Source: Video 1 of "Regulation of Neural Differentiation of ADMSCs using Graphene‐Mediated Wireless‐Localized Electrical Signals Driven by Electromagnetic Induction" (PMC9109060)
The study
The authors grow ADMSCs on graphene film backed with PDMS (a silicone polymer) and spin a permanent magnet above the dish, so that the moving magnetic field induces small electrical signals in the graphene. No differentiation-inducing factors are added. They test whether this treatment changes what the cells become.

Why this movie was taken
It is part of the functional test of cells treated with the rotating magnetic field. Live cells are loaded with the calcium dye Fluo3 (green, brighter when intracellular calcium rises) and filmed by laser scanning confocal microscopy while the neurotransmitter γ-aminobutyric acid (GABA) is dripped in by syringe. Single green channel, one panel. The methods give acquisition rates of 0.5–7.5 frames per second; the exact rate for this movie, the moment of GABA addition and the scale are not given. A companion movie uses dopamine; this file is taken to be the GABA one from its caption number.

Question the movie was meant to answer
Does intracellular calcium change in these cells when GABA is added, and if so, in which cells and when?

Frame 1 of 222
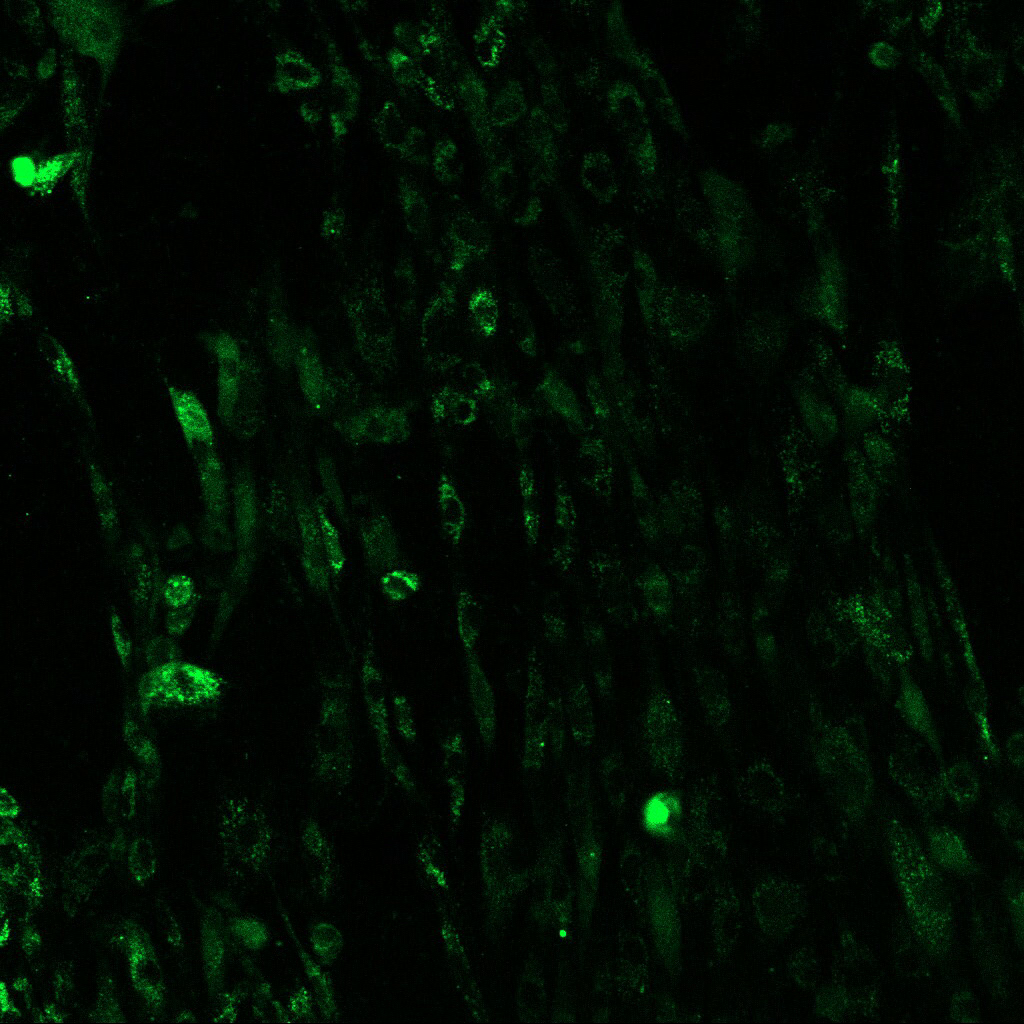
These adipose-derived stromal cells, stimulated through graphene, are mostly near resting calcium: the spindle-shaped cells lie roughly parallel, and most carry only dim Fluo3 signal. Cells normally keep cytosolic calcium around 100 nM by pumping it out or into the endoplasmic reticulum, so opening plasma-membrane channels or IP3-gated stores can raise it within seconds.

The experiment asks whether GABA triggers such a rise. GABA-A receptors are chloride channels; in immature neurons, which hold high internal chloride, their opening depolarizes the membrane and can open voltage-gated calcium channels, whereas in most mature neurons it inhibits. A rise would therefore fit a young neuron-like state, but would not prove it, since undifferentiated stromal cells also show calcium transients, and dripping fluid can evoke them mechanically or through released ATP.

The baseline is uneven. Some cells glow diffusely, as expected for cytosolic dye, while many show grains around a dark nucleus, probably dye trapped in organelles, which would report cytosolic calcium poorly. A few rounded, very bright cells may be stressed or dying with high calcium, or simply heavily loaded. Fluo3 is not ratiometric, so each cell must be judged against its own starting brightness. One frame cannot show whether any cell is already active.

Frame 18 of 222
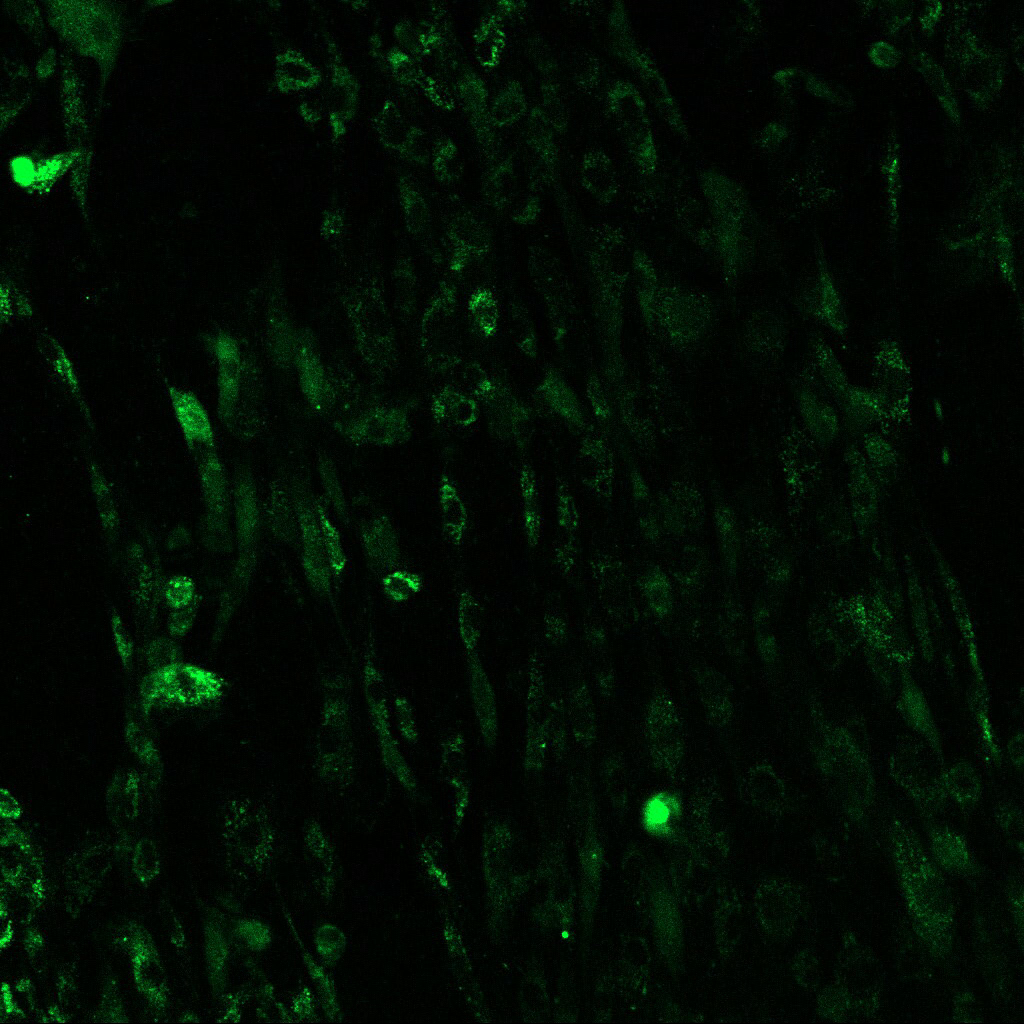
The culture as a whole is still holding its resting calcium. Most spindle-shaped cells keep the dim level they started with, and no cell shows a clear rise. GABA has either not reached them or not yet evoked anything, and the movie does not mark the addition. The baseline is short, because the file holds each recorded image for six frames and these 18 frames contain only three images.

The third image, from frame 13, carries the main event, and it is mechanical. At the upper right, a loosely attached spindle cell lifts out of place and curls over into open space, probably the one that had been lying across its neighbour, since that neighbour now ends in a bare taper. In the same image the lower part of the layer is displaced slightly. Moving fluid would do this to a poorly anchored cell, so liquid may be arriving now, but that is a guess; a knock to the dish could also jolt the layer.

The brightest rounded cells stay bright without visible pulsing, which fits sustained high calcium or heavy dye loading, although their centres are too bright to show a further rise. The perinuclear grains also mostly persist, as expected for dye held in organelles.

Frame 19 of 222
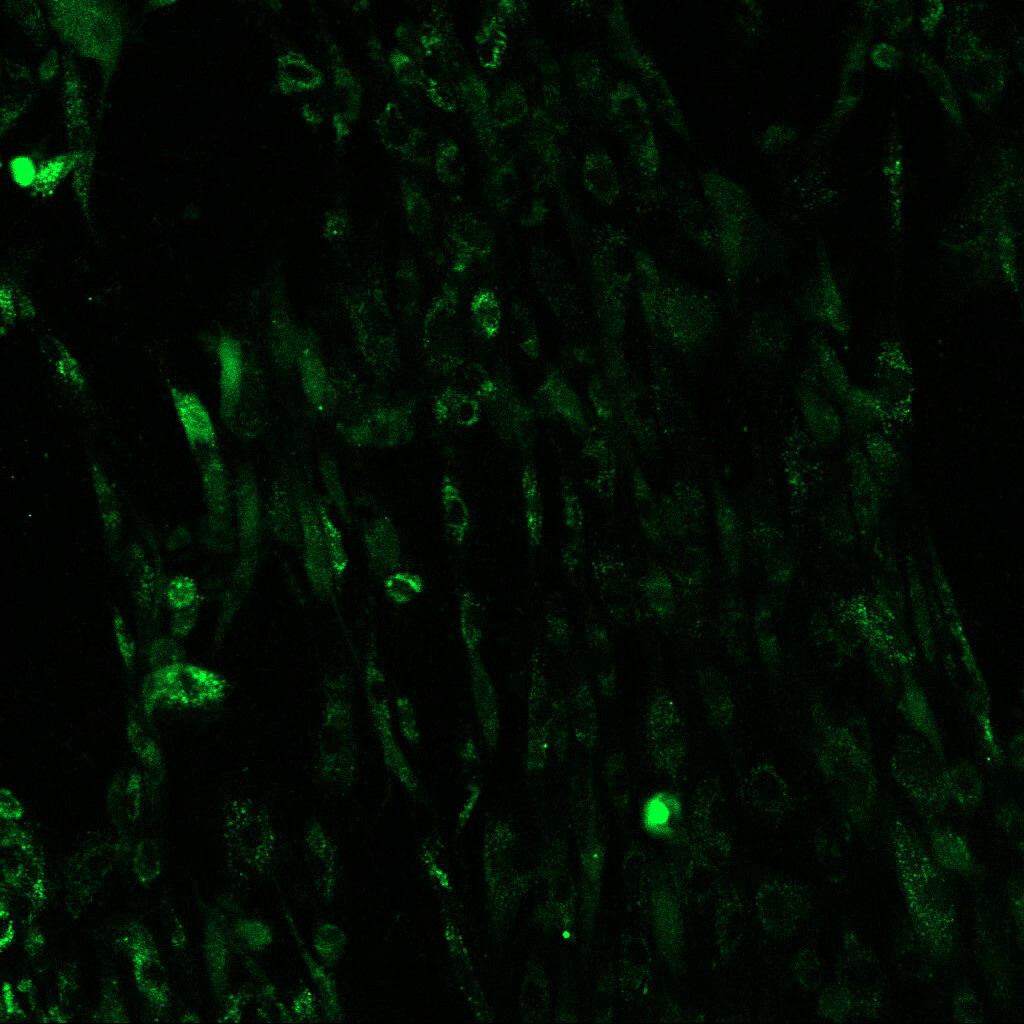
One cell now raises its calcium sharply. The elongated spindle cell beside the bright-topped one becomes about 2.5 times brighter in this single step and fills smoothly, as free cytosolic Fluo3 does when calcium enters or leaves stores. Its bright-topped neighbour changes by less than a tenth, so a general change of focus does not explain it well. This is the next recorded image, since the file repeats each one six times, so at the stated rates the rise took at most about 2 seconds.

The layer is still being disturbed. Cells across the field are displaced together by a small amount, and the loose spindle cell at the upper right has swung from its curled position to lie straight up and to the right, apparently held at one end. A tethered cell swinging like this suggests flowing liquid, so the drop may be arriving, but nothing marks it.

The calcium rise therefore coincides with mechanical disturbance. GABA could have reached this cell, but stretch, or ATP released by disturbed cells, could do the same; adipose stromal cells raise calcium in response to ATP (PMC6298923). Most other cells stay at their resting level. A few show weaker increases, which the moving layer makes uncertain.

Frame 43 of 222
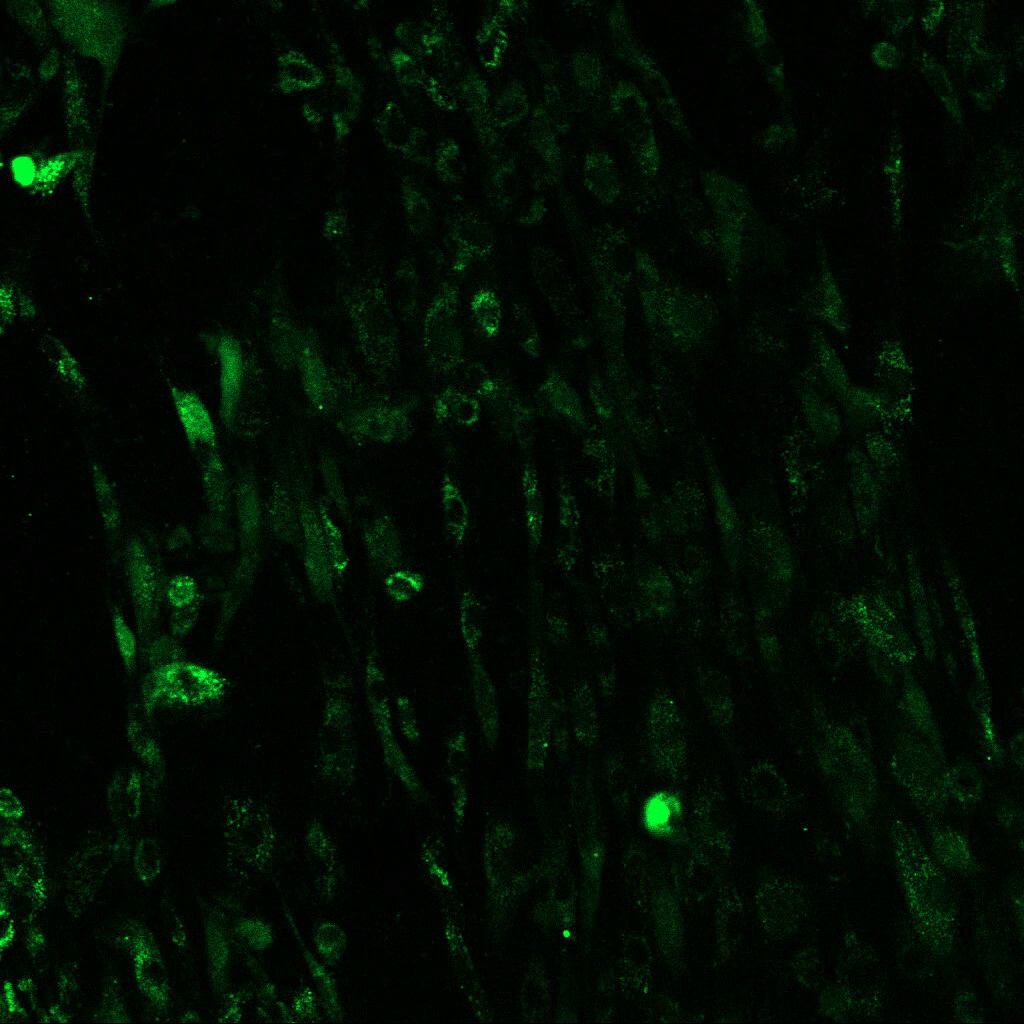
Calcium now rises cell by cell in about ten scattered cells, with no wave crossing the layer. The two left-edge spindle cells beside the small round granular cell fill smoothly but not together: the upper one roughly doubles from frame 25, the lower one gains about half at frames 37–43. A spindle cell and a rounded cell in the right half of the layer also roughly double by frames 37–43. Neighbours of these cells keep their brightness, so the cells behave as independent responders, each opening channels or releasing stores at its own moment.

The elongated cell beside the bright-topped one peaked at frame 25 and has already lost about a fifth of its signal while the population has not dimmed. Pumps clearing calcium would give this rise and fall, which a changed optical slice explains poorly.

The loose spindle cell at the upper right swings through vertical to lean the other way by frame 37, when the layer largely settles. So this is one tethered cell being moved, not different cells entering focus. If flowing liquid moved it and carried GABA, the rises follow its arrival; shear and released ATP remain alternatives. The disturbed images also leave the weaker early rises less certain than the strong ones.

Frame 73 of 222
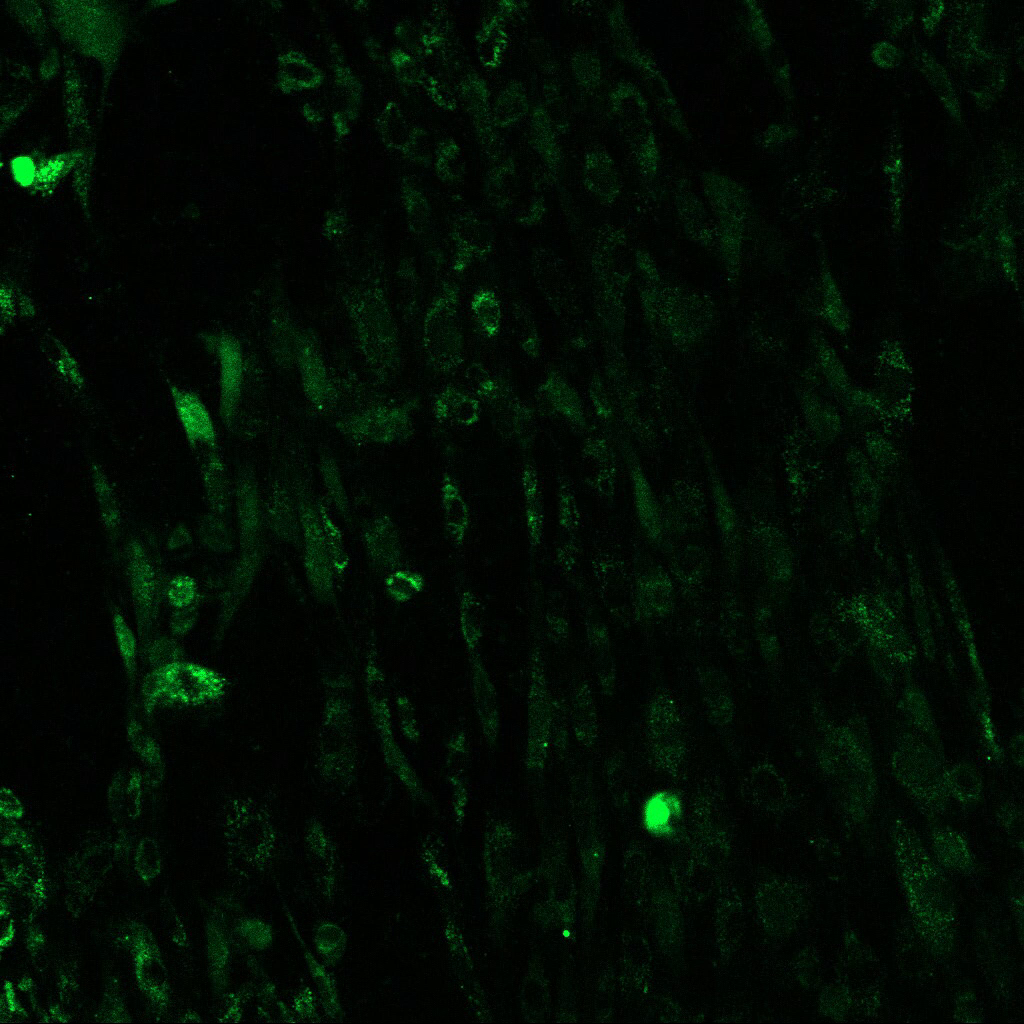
The layer is now mechanically quiet, yet further cells raise their calcium one at a time. The clearest is the spindle cell right of centre, which begins to brighten near frame 61 and is about 2.5 times brighter by frame 73, with smooth Fluo3 signal filling its tapered body. The spindle cell just to its right, which had risen earlier, declines over the same images. Neighbours moving in opposite directions while cell outlines hold still are hard to explain by refocusing, so this is best read as a calcium rise within that cell, by channel entry or store release.

A cell in the upper middle climbs more gradually, one in the upper part of the layer rises by about half, and a rounded cell right of centre peaks near frame 49.

The left-edge pair and the elongated cell are past their peaks. They lose about a tenth to a fifth of their signal, against about a twentieth for the layer as a whole, as expected when pumps clear calcium. The loose cell at the upper right bends only slightly. Most cells still do not respond, and no wave links those that do, so the response, whatever triggers it, is decided cell by cell.

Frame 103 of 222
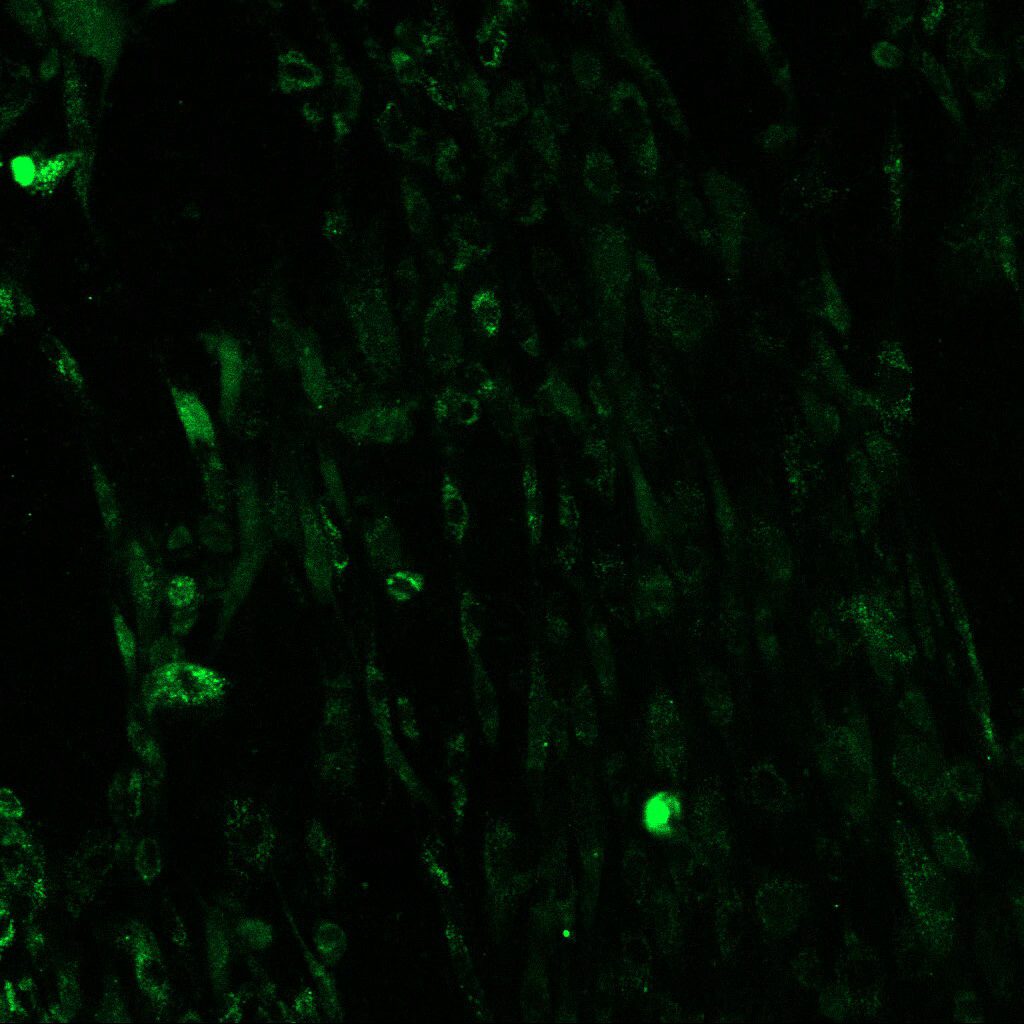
The spindle cell right of centre is now clearing its calcium: it loses nearly a fifth of its Fluo3 signal, whereas the layer as a whole loses about a twentieth, the steady loss that bleaching or dye leakage would give. A quick rise over two or three images and a much slower fall is what release or entry followed by pumping looks like, so this candidate behaves as a calcium transient.

New cells respond meanwhile. The cell in the upper middle of the layer goes from faint grains to a smooth fill at frames 79–91, rising by almost half, and has only begun to level off. A small cell below the centre of the layer nearly doubles. In the lower-left cluster, one cell at the edge doubles, and a cell toward the right gains less than half.

The responders are well separated and start in different images, so no signal sweeps the layer. The left-edge pair and the elongated cell continue to decline without a second rise. If GABA is present, it does not synchronize the cells; each seems to cross a threshold in its own time, or the activity is spontaneous.

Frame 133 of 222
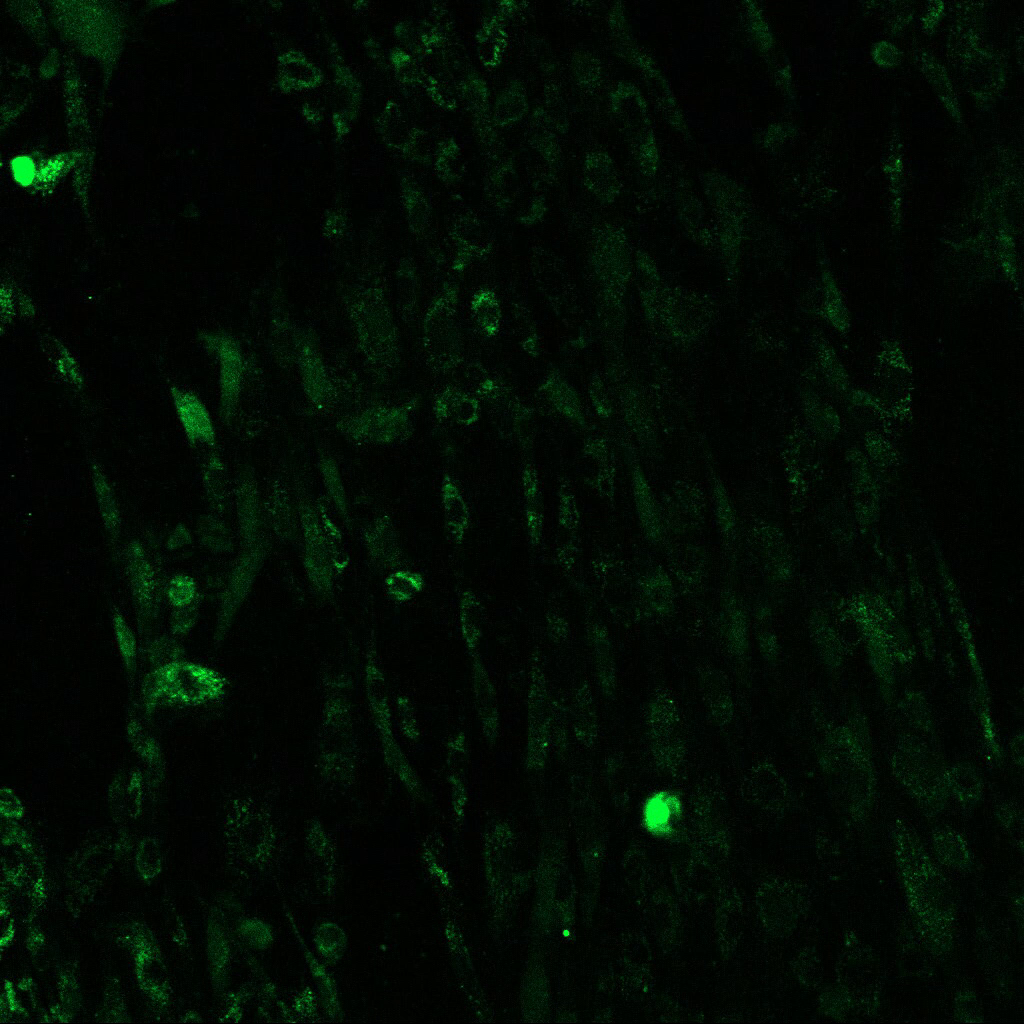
Three neighbouring cells toward the right edge raise their calcium almost together at frames 109–121. A faint cell and the one to its right roughly double, and the granular cell beside them gains a smooth fill along its lower body, about half brighter there. Their close timing suggests a shared local trigger, such as ATP or gap-junction coupling, but chance overlap of independent events is possible.

Near the bottom middle, a faint spindle cell also fills, more than doubling, and the dark nucleus seen earlier disappears into the even signal. Another cell just above it about doubles more slowly. These look like cytosolic calcium rises, because the ringed cell and the round granular cell at left keep their internal patterns, and the layer holds still. A new optical slice would have altered them too.

Earlier responders continue down. The spindle cell right of centre loses another seventh of its signal and the upper-middle cell about an eighth, both faster than the layer as a whole. The transients thus share a shape, a fast rise and slow recovery, but not a common start. Most cells still show no rise.

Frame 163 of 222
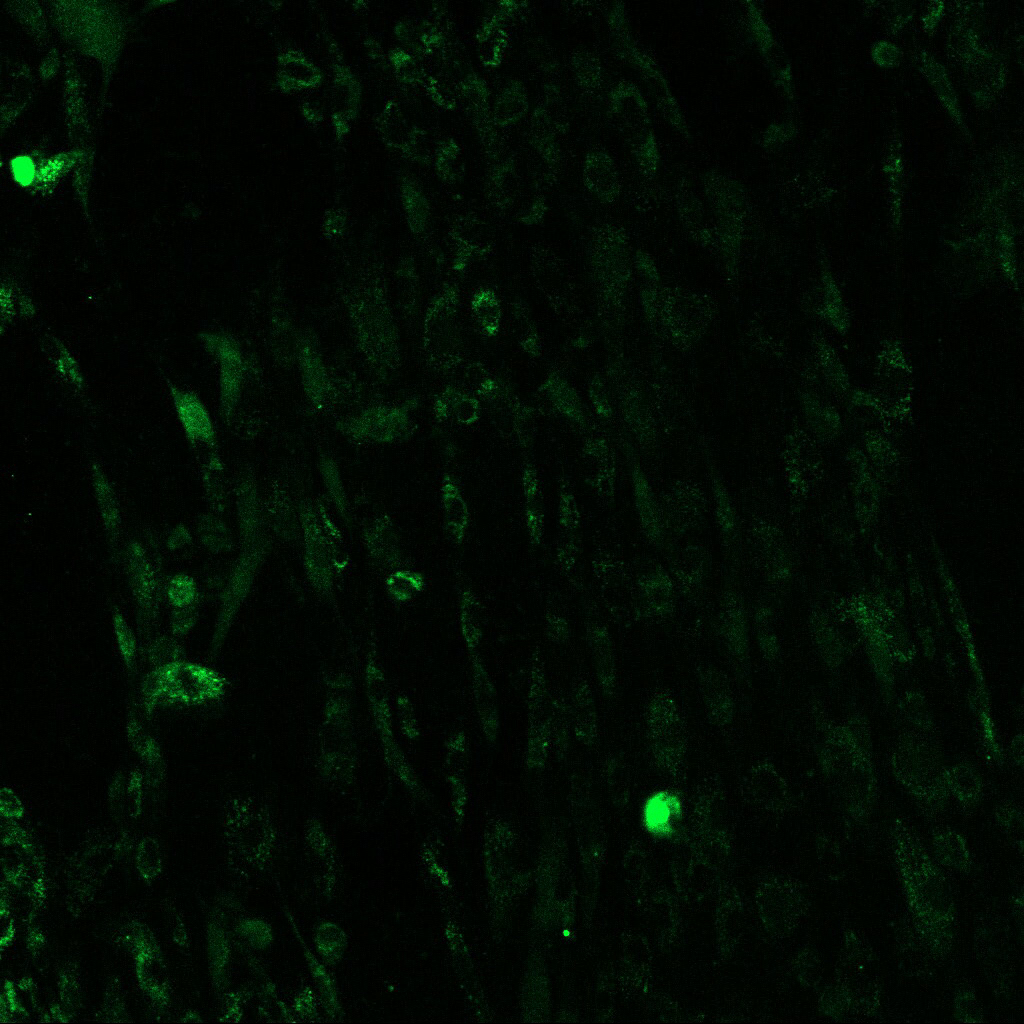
Fewer cells start calcium rises now, while the earlier ones recover. In the upper part of the layer, one short spindle cell gains a smooth fill from about frame 139 and is roughly half brighter by the end. At left, the lower process of the long, faint cell beside the large granular cell brightens by about half at frames 139–151, so its thin extension becomes visible further down. Both changes are confined to their cells, as calcium entry or store release would be.

The granular cell's two neighbours near the right edge, the spindle cell right of centre and the faint one near the bottom middle all fade by about a tenth to a seventh. The layer as a whole loses about a twentieth, so pumps clearing calcium probably add to bleaching in these cells.

At left, the bright-topped cell, ringed cell and large granular cell keep their patterns without pulsing. Their stability shows that the optical slice is holding, and argues against active oscillations there, though organelle-trapped dye could hide small cytosolic changes. There is still no wave or synchronous rise across the population.

